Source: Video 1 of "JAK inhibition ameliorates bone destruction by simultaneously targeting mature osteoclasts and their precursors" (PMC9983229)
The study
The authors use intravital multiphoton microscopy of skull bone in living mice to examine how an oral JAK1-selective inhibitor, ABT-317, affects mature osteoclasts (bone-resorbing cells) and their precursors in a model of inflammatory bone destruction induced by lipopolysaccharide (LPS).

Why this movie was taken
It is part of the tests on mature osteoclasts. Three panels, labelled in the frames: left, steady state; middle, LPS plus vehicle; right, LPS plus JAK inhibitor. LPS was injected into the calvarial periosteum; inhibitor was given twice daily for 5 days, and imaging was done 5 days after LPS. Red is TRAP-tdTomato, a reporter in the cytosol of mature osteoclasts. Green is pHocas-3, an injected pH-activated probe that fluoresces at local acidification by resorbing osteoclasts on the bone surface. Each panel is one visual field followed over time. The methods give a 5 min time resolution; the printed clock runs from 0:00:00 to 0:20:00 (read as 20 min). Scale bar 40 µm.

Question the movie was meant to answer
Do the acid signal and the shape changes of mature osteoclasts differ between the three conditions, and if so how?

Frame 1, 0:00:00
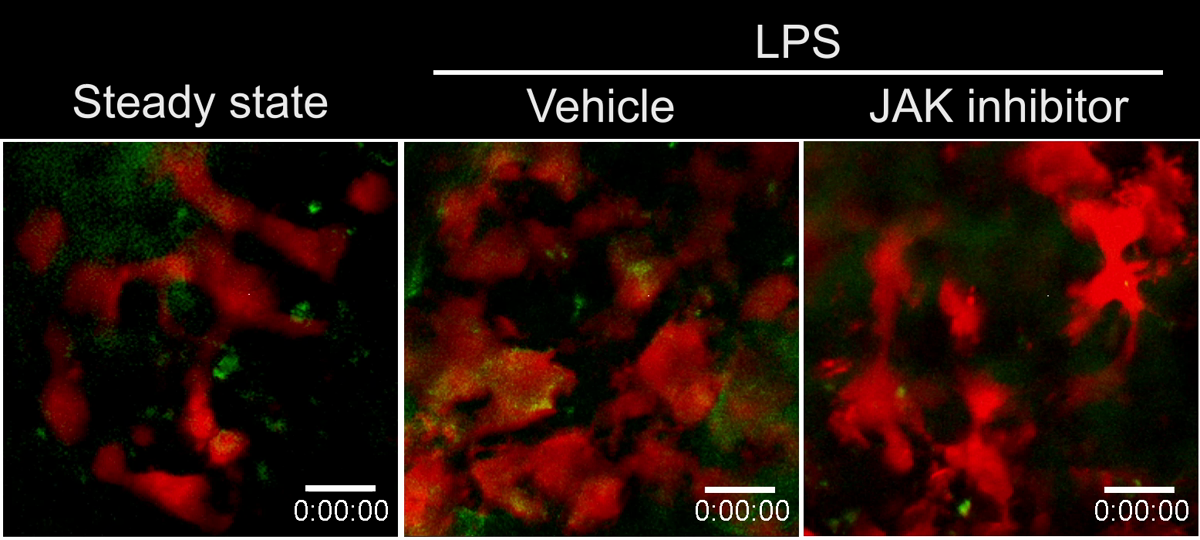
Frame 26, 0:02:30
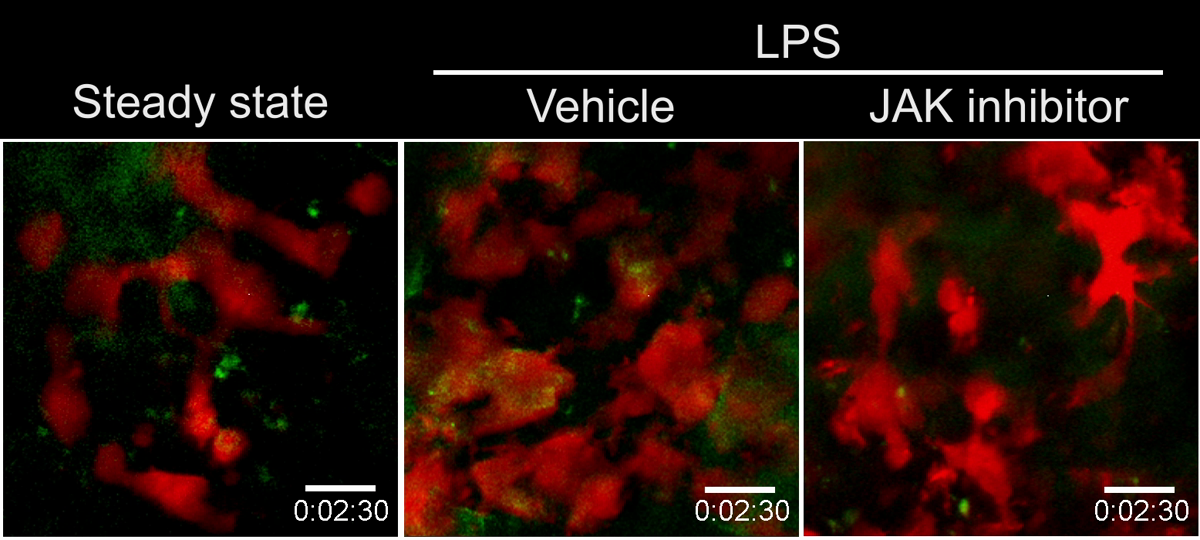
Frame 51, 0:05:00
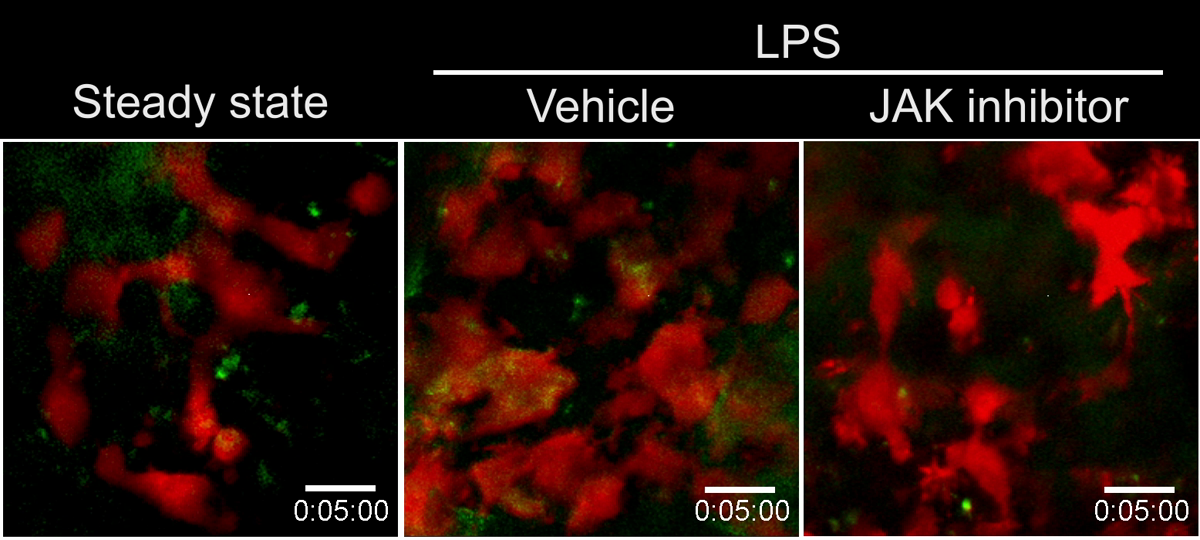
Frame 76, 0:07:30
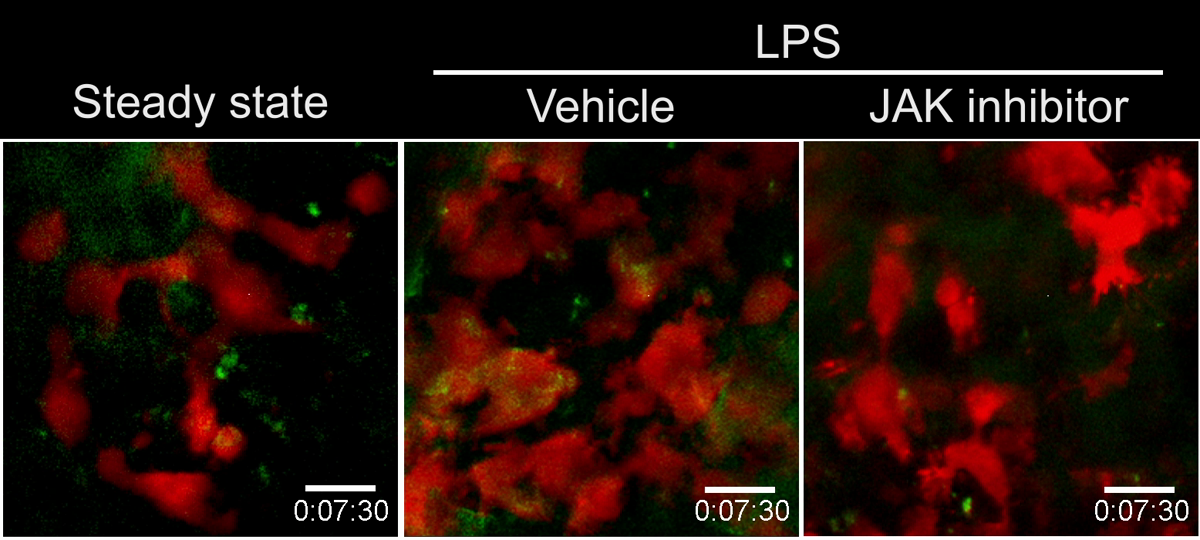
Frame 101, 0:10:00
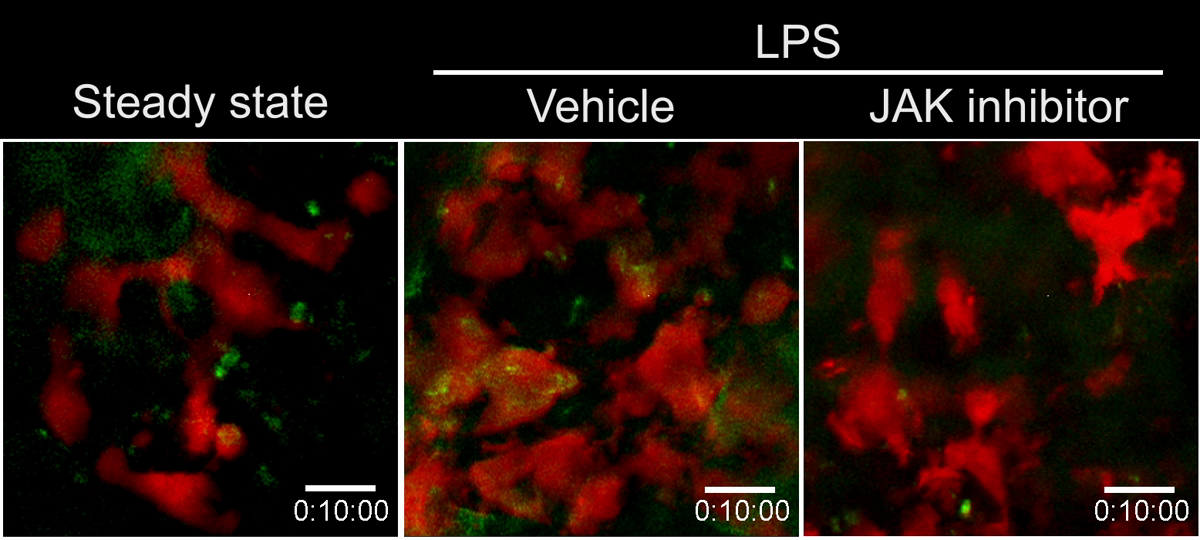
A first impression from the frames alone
The movie holds 41 time points; at the stated 5 min interval they would span about 200 min, not 20 min. Seen: the clock advances 30 s about every five frames, which gives 41 time points between 0:00:00 and 0:20:00. The background gives a 5 min time resolution, ten times longer than 30 s. Inference: if each time point is really 5 min, the movie spans about 3 h 20 min and every rate in the notes is about tenfold too fast. The process that parts 'within 30 s' would then part within 5 min, which changes elastic recoil into slow retraction. Bleaching, viability over hours and slow probe build-up would also matter more. Comparisons between panels survive only if all three share the same interval.

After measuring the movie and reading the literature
Movie clock and stated imaging interval differ
The movie really holds 41 separate images stamped 30 seconds apart, and the five-minute interval quoted against that clock is stated in the paper for deep snapshot scans, so a 200-minute recording is possible but not supported.

No raw timestamps are available, so the true interval cannot be proved. What can be checked is the count, the independence of the images, and whether the cells' motion agrees with the paper's own motility values.

The count is right. All three panels change together at 41 time points, and the clock advances 30 s each time to 0:20:00. The images are truly separate: the noise ratio is that of independent frames in 3 of 3 panels, while interpolated and averaged controls were clearly detected.

The premise that each image took 5 min is not supported. The paper gives 5 min for pHocas-3 snapshot stacks through 50-150 um of bone, and 30 s for the time-lapse it describes, of precursors on another microscope. For this movie it gives nothing. Both sister movies have 21 points on a 30 s clock, as Methods say.

I then asked how much osteoclast area changes. Fig. 1C plots this as a deformation index, called 5 min in a drawing and 10 min in the text. If images are 5 min apart, that is one or two steps: only 1/10-2/13 or 2/10-5/13 objects then lie in their group's published range, nearly all others being too still. At 30 s, 5 min is ten steps, and 5/10-9/13 lie inside.

The test is limited. There is one field per condition and few objects, and my segmentation differs. It compares the movie with an analysis that may share its clock. It cannot separate 30 s from 1 min. The field also fails to reproduce the published order: steady state is low and vehicle is not the stillest. Speeds in Video 2 look right but share the same circularity.

The strongest evidence for the reader is outside this paper. In 2018 the same laboratory recorded pHocas-3 time-lapse at 5 min, in almost the same words (PMC5775424). I therefore keep 15% for a 200 min movie and about 70% for the printed clock.

The recoil argument adds little. One strand in the inhibitor panel thins, parts around clock 5.0-5.5 min, and withdraws over several images, which looks gradual at either interval. Retraction within 20 min is known in living bone (PMC7938889).

What remains is a documentation gap: the interval is unstated and the deformation index has two durations. Rates should be quoted 'by the printed clock'. This is not a biological finding.

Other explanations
1. True interval 5 min, clock wrong, about 200 min: for, the 2018 practice and wording, and shared-clock circularity; against, 5 min is given here for snapshots, and few objects fit at lag 1-2. About 15%. 2. Another interval, such as 1 min (used for deformation analysis in 2018): lag 10 would be the stated 10 min index and fits equally well, so my test cannot separate it from 30 s; against, the clock. About 13%. 3. Interpolated or averaged frames: excluded by a check for linear interpolation and 3-frame averaging. Under 1%. 4. Different intervals in different panels: untested; one shared clock is the only evidence. About 2%.

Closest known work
PMC5775424 (opened; same laboratory, 2018) is nearest: same TRAP-tdTomato mice, probe, depth and z-step; there 5 min is the pHocas-3 time-lapse interval, and 1 min thin stacks serve a 10 min deformation index. Differs: in the 2023 paper 5 min is attached to snapshots. PMC6237210 (opened; same laboratory): same t=0 to t=5 index, stated as 5 min. PMC7938889 (opened): osteoclasts in living bone imaged every 20-90 s; process retraction began within 20 min of RANKL. PMC7417741 (opened): same probe, no interval in the passages read. Left as new: only the note that this movie's interval is undocumented; no biology.

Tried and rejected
Precursor speed in Video 2: tracked medians 1.68/1.96/1.97 um/min at 30 s against plotted means near 2.0/1.6/2.1. Not independent proof: the plot uses the same clock, steps were capped at 6 um, localisation noise adds speed, and the published order of steady state and vehicle was not reproduced. The first version of that tracker failed. Noise correlation could not test averaging and was replaced by a check. Drift gives no clock, as drift may have been corrected. The JAKi strand thins, parts around clock 5.0-5.5 min, and its ends separate over several images at very roughly 2-5 um per step (one strand); this is plausible at either interval.

